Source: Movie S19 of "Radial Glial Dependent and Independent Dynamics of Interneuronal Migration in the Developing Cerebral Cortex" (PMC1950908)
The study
The authors live-image interneurons, which arise in the ganglionic eminence and enter the cerebral wall, in embryonic mouse cortex. They ask how these cells move within the wall and whether the radial glial scaffold influences them.

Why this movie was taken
It belongs to the set that follows interneurons in separate layers of the wall; this one is the intermediate zone. Vibratome slices of embryonic day 16 cortex from Dlx5/6-cre-IRES-EGFP mice were filmed soon after sectioning. Only interneurons generated in the ganglionic eminence express EGFP (green); no radial glial label is described for this movie. Single panel. The printed compass shows pia up, ventricular surface (VS) down, ganglionic eminence (GE) left, cortex (CX) right. Coloured asterisks are added by the authors to mark individual neurons. Time length 11.2 h over 85 frames, so about 8 min per frame (calculated; 8 min is stated for a related movie). No scale bar or clock is visible in the frames supplied.

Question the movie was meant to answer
How do individual interneurons move within the intermediate zone, in which directions, and what do their leading processes look like as they move?

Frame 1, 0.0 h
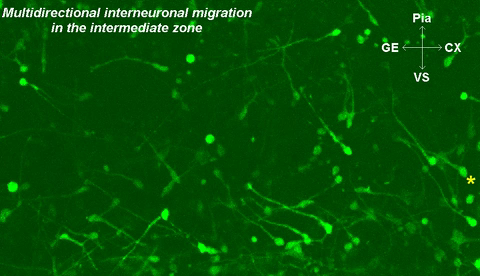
The EGFP-filled cells are interneurons born in the ganglionic eminence and now spread through the intermediate zone, where they share space with radial glial fibres and growing axons that carry no label here. From other work, such a neuron extends a leading process that samples guidance cues. Microtubule pulling ahead of the nucleus and actomyosin contraction behind it then advance the soma in jumps. Tangential travel brings these cells from the eminence into the cortex, but they must also change course to reach their layers. The movie asks which routes individual neurons take once inside this zone.

The population is already polarized but shares no single heading. Many neurons have a compact soma and one dominant long process, some of them branched. Several in the deeper part of the field send processes obliquely toward the pia and ganglionic eminence, and one of these ends in a swollen tip, possibly a growth cone. Another neuron nearby points its process toward the ventricle instead. If these are leading processes, many cells are set to move back toward the eminence rather than deeper into cortex, though a still cannot exclude trailing processes. The bright round cells without processes may be paused, damaged by slicing, or extending out of the focal plane.

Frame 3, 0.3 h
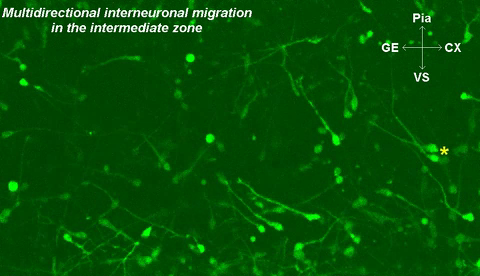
Many interneurons are now migrating, and the direction of soma movement settles what the long processes are: most are leading processes. In the deep group, the brightest soma advanced toward the pia and eminence while its swollen tip also moved forward and ended in a short fork, which fits a growth cone sampling its surroundings. Its two neighbours advanced along similar headings. One kept going, while the other jumped early and then nearly stopped, as expected if nucleus-moving contractions come in bursts.

The starred neuron moved quickly the same way, its process reaching well ahead, and came alongside a neighbour that stayed almost still. So shared surroundings do not impose a shared pace.

Headings differ too. The neuron whose process points to the ventricle moved ventricle-ward and toward the eminence, while a dimmer deep cell appears to travel toward the cortex behind its own process. The large round cells without processes did not move, consistent with paused or damaged cells.

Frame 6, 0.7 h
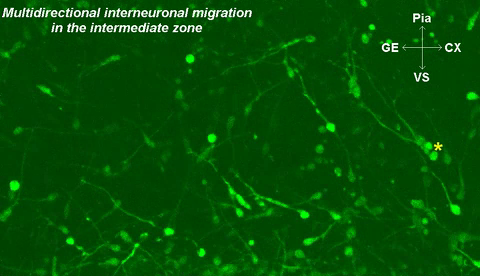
Individual interneurons are moving in jumps, each on its own schedule. The brightest soma of the deep group drew in its pointed rear and then stalled, while its dimming tip still crept forward, so process growth and soma movement are partly uncoupled. Its middle neighbour jumped, slowed, then jumped again, ending spindle-shaped just behind a swelling in its leading process. In other migrating interneurons, such a swelling holds the centrosome and Golgi before the nucleus is pulled in, and that is probably the case here.

Elsewhere, a deep neuron separated from a stationary round cell in one large jump toward the eminence, then nearly stopped. The starred neuron slowed beside its neighbour as a leading process from the pair lengthened.

Opposing routes persist: one deep neuron advanced toward cortex and pia behind its process, and another near the eminence side moved cortex-ward, so a slice-wide drift cannot explain these movements.

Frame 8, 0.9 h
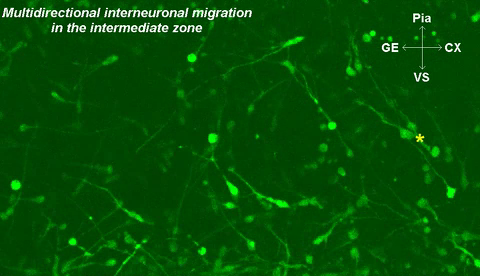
Several interneurons completed jumps at once, and the close pair of interneurons broke apart. The starred neuron moved at a fairly even pace toward the pia and eminence, leaving its round neighbour behind. A second soma, hidden in that cluster earlier, jumped along its own leading process and then slowed. Behind them, a brighter neuron sped up along a similar heading as its thin process appeared to extend toward the starred cell. They may share an unlabelled substrate, such as axons or a glial fibre.

In the deep group, the middle neuron's soma moved into the swelling ahead of it and became a compact teardrop, supporting the earlier guess that the swelling precedes nuclear entry. The stalled brightest neuron stretched into a long spindle, then gathered its cell body forward, probably as rear contraction pushed the nucleus through a narrow space. The neuron that had separated from a round cell also jumped again.

Cortex-ward travel continued in one deep neuron and one near the eminence side.

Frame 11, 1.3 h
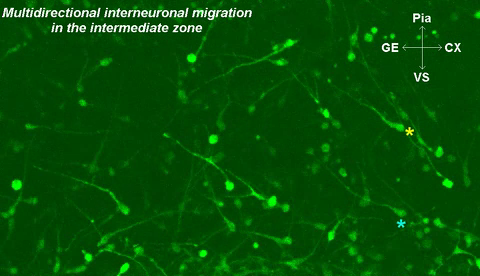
Interneurons here alternate between holding the nucleus still and moving it in a burst, and a round soma does not by itself mean a damaged cell. One bright round neuron, anchored on a process pointing toward the pia and eminence, stayed put while a dimmer neuron came up behind it along the same path. Once they were alongside, the round one jumped ahead within about 8 min and became irregular. Contact may have triggered this, but independent timing is equally possible; the shared path suggests a common substrate.

The newly starred neuron's soma came into view and advanced along its leading process toward a stationary cell body. The first starred neuron slowed and elongated.

In the deep group, a leading process tip kept extending toward the eminence and pia while the nearby somata rounded and barely advanced, again separating exploration from nuclear transport. A neuron behind moved up against one of these somata.

Opposing travel continued: one deep neuron jumped cortex-ward, then stopped, while a neuron nearer the pia headed toward the ventricle and eminence.

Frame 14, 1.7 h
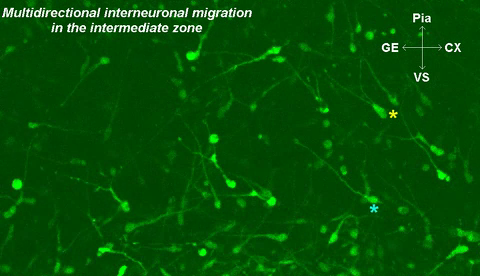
Nuclear transport and leading-process remodelling run side by side here. The bright round neuron that lies pia-ward of the second starred cell had a small swelling ahead of its soma. The swelling filled, the cell became two-lobed, and most of its signal is now in front with a small lobe behind. This is probably the nucleus squeezing into the swelling, pushed by rear actomyosin contraction. Its neighbour lengthened, and a new side branch grew from its process swelling toward the eminence, opening an alternative heading.

Exploration can also reverse: in the deep group, the tip that had been extending withdrew while its soma stayed put, and a process nearer the eminence shortened and became kinked and beaded.

The second starred neuron drew alongside the stationary cell as its tip extended well beyond, so that cell was not its endpoint. The first starred neuron kept advancing. A neuron nearer the pia held still, then jumped toward the eminence and ventricle, while a deep one jumped cortex-ward and stopped.

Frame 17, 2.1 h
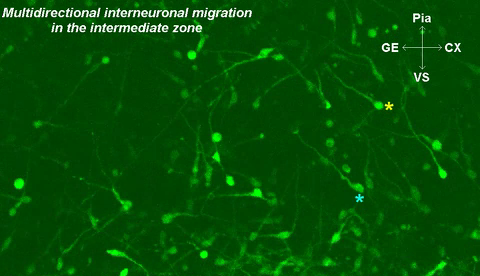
Nuclear transport completes here in the deep group: the bright neuron trailing a swelling in its leading process moved its soma into that swelling, over about 16 min. A dimmer cell that had overlapped it is left behind. The two-lobed neuron pia-ward of the second starred cell also absorbed its rear lobe and became a teardrop, then paused, as expected when rear contraction finishes a jump. Its neighbour rounded up while its eminence-ward branch lengthened, so exploration continued during a nuclear pause.

The second starred neuron crossed in front of a neuron whose leading process points to the pia, and each kept its own heading. Contact therefore did not redirect either cell, and they probably follow different substrates or cues.

The first starred neuron advanced little, while its neighbour jumped pia-ward and toward the eminence in about 8 min. A deep neuron travelled cortex-ward behind its long process, then slowed; another, nearer cortex, moved toward the ventricle and eminence.

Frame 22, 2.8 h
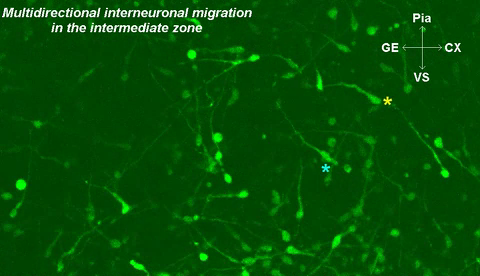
Interneurons here change heading by replacing the leading process before the soma moves. The pia-ward starred neuron kept its soma in place while its oblique, pia-pointing process lost its distal part. A thin side branch toward the eminence thickened and became the dominant process, in about 16 min. Probably one branch was stabilised on a new substrate or cue while the other withdrew; a turn of the soma is not yet visible.

The neuron just on its eminence side paused, then jumped pia-ward, elongating as it went.

The deeper starred neuron jumped, slowed while passing a stationary round cell, then jumped again, leaving a short trailing tail. Its soma reached the site of an earlier process swelling, again consistent with swelling before nuclear entry.

Nearer the pia, a dim neuron travelling toward cortex and pia met another moving toward pia and eminence. Both slowed as their paths crossed, without reversing, so neighbours again use opposing routes in the same space.

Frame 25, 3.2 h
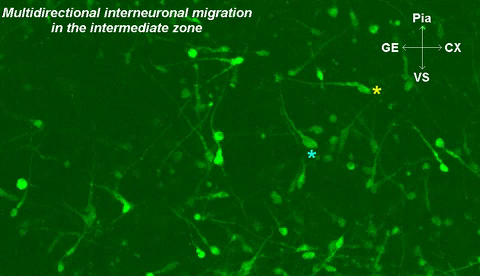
Interneurons here complete a change of heading: the new leading process grows first, then the soma follows. The pia-ward starred neuron's eminence-pointing process lengthened greatly and straightened, while its soma moved, paused, then advanced along it. The turn that was pending is now visible, which supports the branch-replacement reading; the extended process probably gained anchorage for pulling the nucleus.

The deeper starred neuron withdrew its trailing tail, rounded up and barely moved for about 16 min, then jumped past the bend in its leading process. Rear actomyosin contraction probably drove that release.

Jumps are not obligatory. A dim neuron with a long process toward the eminence kept a fast, nearly even pace and passed pia-ward of this paused starred cell. Another dim neuron slipped behind it, heading toward pia and cortex, so neighbours still use separate headings in shared space.

Deeper, a dim neuron moving pia- and cortex-ward converged on a brighter pia-bound neuron and came alongside it, perhaps onto a common unlabelled substrate.

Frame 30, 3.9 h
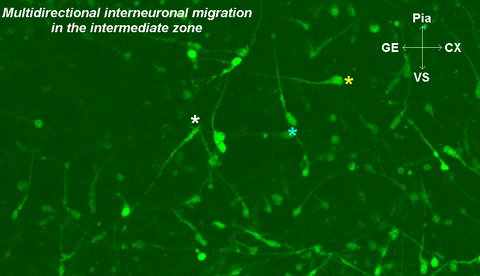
Interneurons use routes toward both the ventricle and the pia in the same patch of tissue, and crossing does not merge their headings. The newly starred neuron travels toward the ventricle and eminence in uneven steps, its straight leading process extending well ahead. The deeper starred neuron does the opposite: its process grew pia-ward across the other starred neuron's eminence-pointing process. Its soma crept for about 24 min, then jumped in about 8 min. A dim neuron behind a long eminence-directed process overlapped it and left along its own path in the same interval, so brief contact may have delayed both, though they could simply lie at different depths.

The pia-ward starred neuron kept to its new heading, advancing slowly before a larger final step, so its turn is lasting.

Deeper, a neuron moved steadily toward pia and cortex behind a long process, so an even pace is not limited to eminence-bound cells. The bright teardrop neuron became lobed and closed on the stationary round cell ahead, probably as its nucleus was squeezed forward.

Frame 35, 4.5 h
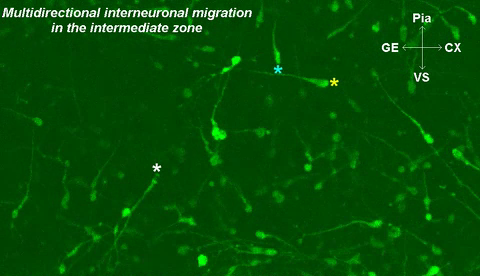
Interneurons here keep jumping along their established headings, even where paths cross. The pia-bound starred neuron jumped, paused for about 8 min as it narrowed into a spindle, then jumped across the eminence-bound starred neuron's leading process and crept on. Neither turned, and the eminence-bound neuron advanced only slowly. The ventricle-bound starred neuron moved in two bursts along a process that extends past a stationary bright soma, so that cell did not stop the process. Its soma thinned and dimmed, perhaps in a tight space or leaving focus.

A dim eminence-bound neuron drew its soma along its thin process up to a small bright spot, over it, and then past it. The spot has held almost the same place since the movie began, long before this neuron arrived. It is therefore most likely a detached fragment, not a swelling or a centrosome of this cell, and the passage does not bear on the order of organelle and nuclear movement.

The bright lobed neuron climbed alongside the stationary round cell, toward the base of the pia-directed process. Nearer cortex, two neurons moved pia-ward, one veering toward the eminence and the other toward cortex, which argues against drift.

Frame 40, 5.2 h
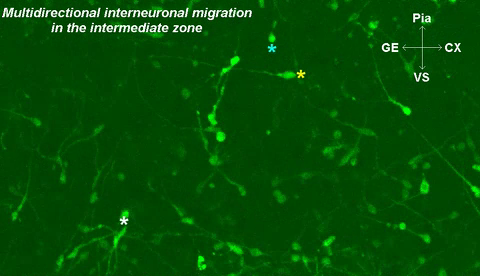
Interneurons here pass or leave neighbouring cells without taking on their pace or heading. The ventricle-bound starred neuron jumped alongside the stationary bright soma, shortened and rounded there for about 16 min, then slipped past into its thickened leading process. The delay may reflect a tight passage or simply the pause of its own cycle.

The bright neuron climbed its pia-directed process and separated from the round cell, which stayed put. The dim eminence-bound neuron advanced into the gap between these two cells, stretching and then compacting on the way, and left the stationary fragment behind. The eminence-bound starred neuron held, jumped, then slowed; the pia-bound one decelerated and rounded up.

Nearer cortex, a neuron stretched into a spindle as it jumped toward pia and eminence, then compacted and crept on. A second long process runs along its vacated path with a soma now coming into view behind, so they probably share a substrate. Deeper, another neuron sped up toward the ventricle and eminence.

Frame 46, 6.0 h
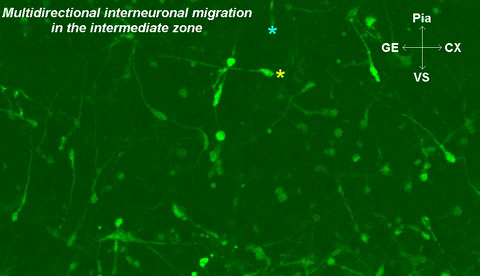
Interneurons here synchronise neither their pauses nor their headings. The eminence-bound and pia-bound starred neurons each held nearly still for about 30 min, then advanced, the pia-bound one fading at the field edge. The ventricle-bound starred neuron instead travelled on past the stationary soma and left the field, so that cell was only a brief obstacle.

Nearer cortex, one pia- and eminence-bound neuron stepped, crept, then jumped as it stretched into a spindle. The neuron following it moved more evenly, and its leading process shortened because its soma advanced faster than the tip. Nuclear transport can thus consume an anchored process without equal growth. Deeper, another neuron crept, then jumped toward ventricle and cortex.

The dim eminence-bound neuron left the bright cluster along a leading process that bends pia-ward, with another dim cell behind on the same curved path. They probably share a substrate, and the bend predicts a turn still to come.

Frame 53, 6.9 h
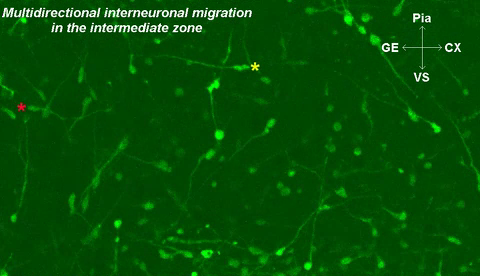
Interneurons here change heading both by following a bend and by swapping leading processes. The dim eminence-bound neuron carried its soma around the curve laid out by its process and now travels pia-ward, so the predicted turn occurred. The neuron behind it did not follow: in about 30 min its pia-directed process withdrew while a ventricle-directed one lengthened, with the soma nearly still. Interneurons are known to redirect by stabilising one branch as another retracts (PMC4396449); what selected the branch here is not visible.

The bright climbing neuron met the bright soma that lay ahead on its line. The two drew together into one compact cluster, with a thin process running from it to the stationary round cell.

Nearer cortex, a cell that looked round showed a pia-directed process, became two-lobed, then jumped and overtook the slower neuron beside it, so a rounded cell can be in a pause. Pia-ward of them, the neuron bound for pia and eminence continued on its way while another came along almost the same line toward ventricle and cortex, its tip well ahead of its soma. If they share a substrate, it does not dictate direction.

The eminence-bound starred neuron advanced gradually, and the newly starred neuron moved slightly cortex-ward behind a forked process.

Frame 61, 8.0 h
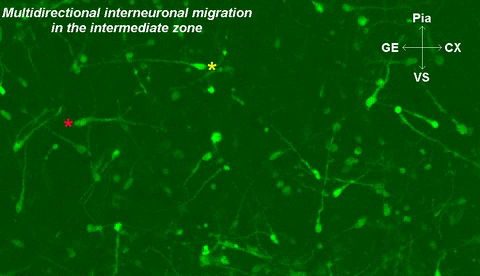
Interneurons here combine opposing routes with different rhythms of nuclear transport. Where the two bright neurons had drawn together, a spindle-shaped soma left toward the ventricle along the thin process and reached the stationary round cell in about 30 min, leaving a compact bright body that stayed put. This is probably the pia-ward neuron passing the climber, but a reversal of the climber is also possible, because their outlines had merged.

Nearer cortex, a neuron moved toward ventricle and cortex along its long leading process, passing another that travelled pia-ward. Neither reversed, so meeting a cell with the opposite heading did not act as a stop signal; they may share a substrate or lie at different depths.

Deeper, one pia-bound neuron advanced in two jumps separated by at least 16 min of near stillness, whereas its brighter neighbour climbed toward pia and cortex more evenly and crossed its process. Beside them, a third soma barely moved while its leading process lengthened and straightened toward pia and eminence, probably gaining anchorage before the nucleus is pulled in.

The cortex-bound starred neuron straightened its process and moved behind it, slowing late. The eminence-bound one crept for about 40 min, then jumped, as expected if rear actomyosin contraction comes in bursts.

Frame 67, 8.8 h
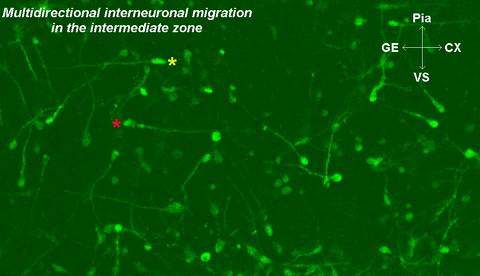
Interneurons here pass one another at close range and keep their routes. An eminence-bound neuron met one travelling toward cortex and pia; their somata overlapped, then separated within about 16 min on their original headings. The cortex-bound one slowed only afterwards, so contact neither repelled nor captured either cell, although a difference in depth remains possible.

Nearer cortex, a round soma jumped repeatedly along its process toward ventricle and cortex, stretching as it went, while its neighbour held still. This again shows that a rounded cell can be between nuclear jumps.

A neuron deep to the stationary bright cell followed its leading process ventricle-ward, then around a bend toward the eminence, leaving its paused neighbour behind. The soma whose process had straightened now crept pia- and eminence-ward, supporting anchorage before transport.

The cortex-bound starred neuron advanced fairly steadily as its formerly branched process became one long shaft reaching the bright round cell, probably through branch selection. The eminence-bound one sped up, then slowed.

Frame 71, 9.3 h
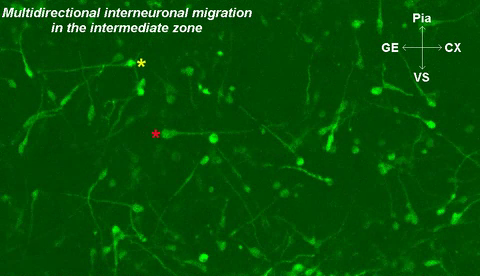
Interneurons here draw their nuclei forward at different times, and passing a neighbour still does not end a route. The cortex-bound starred neuron moved its soma into the swelling just ahead within about 8 min, stretched, then compacted and slowed, again supporting swelling before nuclear entry. Its leading process now runs clearly beyond the bright round cell, so that cell was not its endpoint. The eminence-bound starred neuron sped up while its tip advanced little, shortening the process, which suggests an anchored tip.

Around them, a neuron heading toward pia and cortex jumped, held for about 16 min, then jumped again as a spindle. Another, nearly still at first, accelerated pia-ward. A ventricle-bound neuron barely moved for about 16 min, then jumped in about 8 min, probably by rear contraction. The eminence-bound neuron beyond it kept a more even pace.

Deep to the round cell, the paused neuron stayed put while its process straightened and lengthened toward ventricle and eminence. Nearer cortex, a spindle-shaped soma emerged from overlapping cells and moved pia-ward, away from one that stayed almost still.

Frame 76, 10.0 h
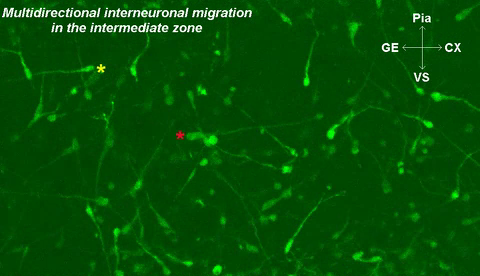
Interneurons here keep extending leading processes at their own pace while nuclei follow separately. The cortex-bound starred neuron's tip shot far ahead toward cortex and pia, then barely advanced in the last 8 min, while its soma moved more slowly to reach the bright round cell. Growth outpaced nuclear transport. The eminence-bound starred neuron did the reverse, advancing in uneven steps as its process shortened, again suggesting an anchored tip.

Just behind it, a neuron showed a pia-directed process with a swelling near the soma, then jumped pia-ward to that level within about 8 min, leaving a short tail. This again fits swelling before nuclear entry.

Nearer cortex, a neuron travelled cortex-ward past a pia-bound soma without stopping, while a deeper one moved the opposite way, toward the eminence, slowing late. On the eminence side, a ventricle-bound neuron followed its bent process, fast then slow, across an eminence-bound neuron's path; neither was redirected, though they may lie at different depths.

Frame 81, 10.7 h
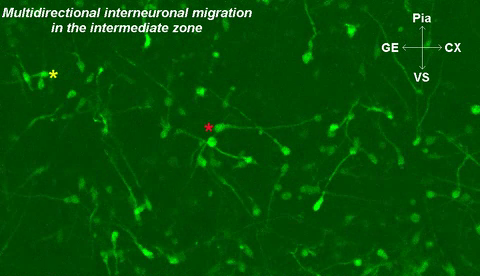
Interneurons here draw their somata forward on leading processes whose tips hold still, so anchored transport now follows earlier exploration. The cortex-bound starred neuron's tip, which had shot ahead, stayed put at a bright swelling for about 40 min. Its soma meanwhile squeezed past the bright round cell on the pial side, regained an oval shape and slowed. The eminence-bound starred neuron sped forward, then advanced more slowly as its process shortened to a stub beside a stationary neuron.

Deep to them, a bright neuron lost the cortex-bent end of its process, then extended a longer straight one pia-ward while its soma followed toward pia and cortex. Branch replacement can thus accompany continued nuclear transport.

Two neighbours with parallel pia- and eminence-directed processes differed in timing: one filled out a round soma within about 8 min, then stopped, while the other crept, then jumped late. A dimmer cell separated from the second and extended a process ventricle-ward.

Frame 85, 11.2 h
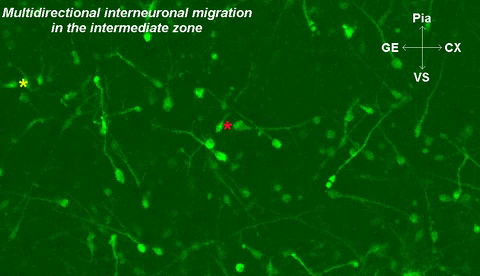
Interneurons here still travel on crossing routes, without a shared schedule, as the movie closes, and a long pause can end. A neuron that had held still beside the stationary round cell for hours, with its main process pointing toward ventricle and eminence, probably set off the opposite way. A soma rose from its place, overlapped the round cell, squeezed out toward the pia and separated within about 25 min. Interneurons can invert polarity, the trailing process becoming the new leading one (PMC4396449), but a third cell passing ventricle-ward at the same time leaves some doubt about identity. Another neuron drew its soma toward the round cell along a process that continues beyond and forks toward the eminence, so the round cell probably lies along a shared path rather than being a target.

The cortex-bound starred neuron advanced slowly while its tip stayed put, again fitting anchored transport. The eminence-bound one reached the field edge. Meanwhile a neuron ran quickly and fairly evenly toward the ventricle, and another moved steadily toward pia and eminence.

The bright deep neuron that replaced its branch lost about two thirds of its visible soma area within about 8 min, then regained much of it as two beads slightly ahead. Squeezing through a narrow gap or leaving the focal plane fits this partial recovery, though fragmentation remains possible.

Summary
Interneurons from the ganglionic eminence cross the intermediate zone as individuals. Each extends a leading process, sometimes branched, and draws its soma along it, usually in jumps of about 8–16 min between pauses. This resembles cultured interneurons, which start a nuclear jump about every 31 min (PMC7642122). In that and other work, microtubule pulling and rear actomyosin contraction move the nucleus; neither is labelled here. At 0.0 h the cells were already polarized along different headings. By 1.7 h the first two starred neurons were moving obliquely toward pia and eminence. Between 2.8 and 3.2 h the first replaced its leading process, then moved its soma toward the eminence, a heading it kept until it reached the field edge at 11.2 h. The second continued pia-ward, leaving around 6.4 h, while a third travelled toward ventricle and eminence (3.9 h to about 5.7 h). The fourth moved cortex-ward from 6.9 h; its process tip shot ahead by 10.0 h and then held still as its soma advanced. Passing cells rarely changed a neighbour's heading, but some unstarred neurons reversed their leading process (6.0–6.9 h).

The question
Individual interneurons move in several directions at once, mostly in jumps, though some keep a nearly even pace. The four starred neurons show oblique-then-eminence-bound, pia-bound, ventricle-and-eminence-bound and cortex-bound routes (1.7, 4.5, 8.0 and 11.2 h). Their leading processes are long, straight or curved, sometimes forked, swollen or shortening; they can extend while the soma pauses, and bends or new branches precede turns (2.8–3.2 and 6.0–6.9 h). The movie answers clearly on the variety of directions and process shapes. It answers only partly on speed, the proportion taking each route and final destinations, because there is no scale bar and many cells leave the field or focus. With glia unlabelled, it cannot identify the substrate.

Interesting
1. The first starred neuron turned by branch replacement: one process shrank, a side branch became dominant, then the soma followed (2.8–3.2 h). A second neuron swapped a pia-directed process for a ventricle-directed one (6.0–6.9 h) but then held still for hours, so a new process does not always bring prompt movement. Elsewhere, repelled branches retract while a stabilised branch sets the heading (PMC4396449). I am confident of the first sequence, not the cause. Locally activating or inhibiting Rac in one branch would test it.

2. Tip growth and soma movement often alternate, and a process swelling sometimes precedes soma entry (1.7–2.1 and 9.3–10.0 h). In cultured interneurons the centrosome moves into such a swelling before the nucleus (PMC7642122). I am fairly confident of the alternation; anchorage and centrosome position here are guesses. Nuclear, centrosome and adhesion markers, with blebbistatin, would test them.

3. Neurons with opposite headings followed almost the same line (6.9 h) or crossed without turning (2.1, 8.8 h), and two bright neurons met head-on before one soma left toward the ventricle (6.9–8.0 h). A shared substrate may guide the path without setting its direction; in a related movie with labelled glia, an inward and an upward neuron use the same glial strand. Confidence is moderate, since cells may lie at different depths. Z-stacks with labelled glia and axons, followed by glial disruption, would test this.

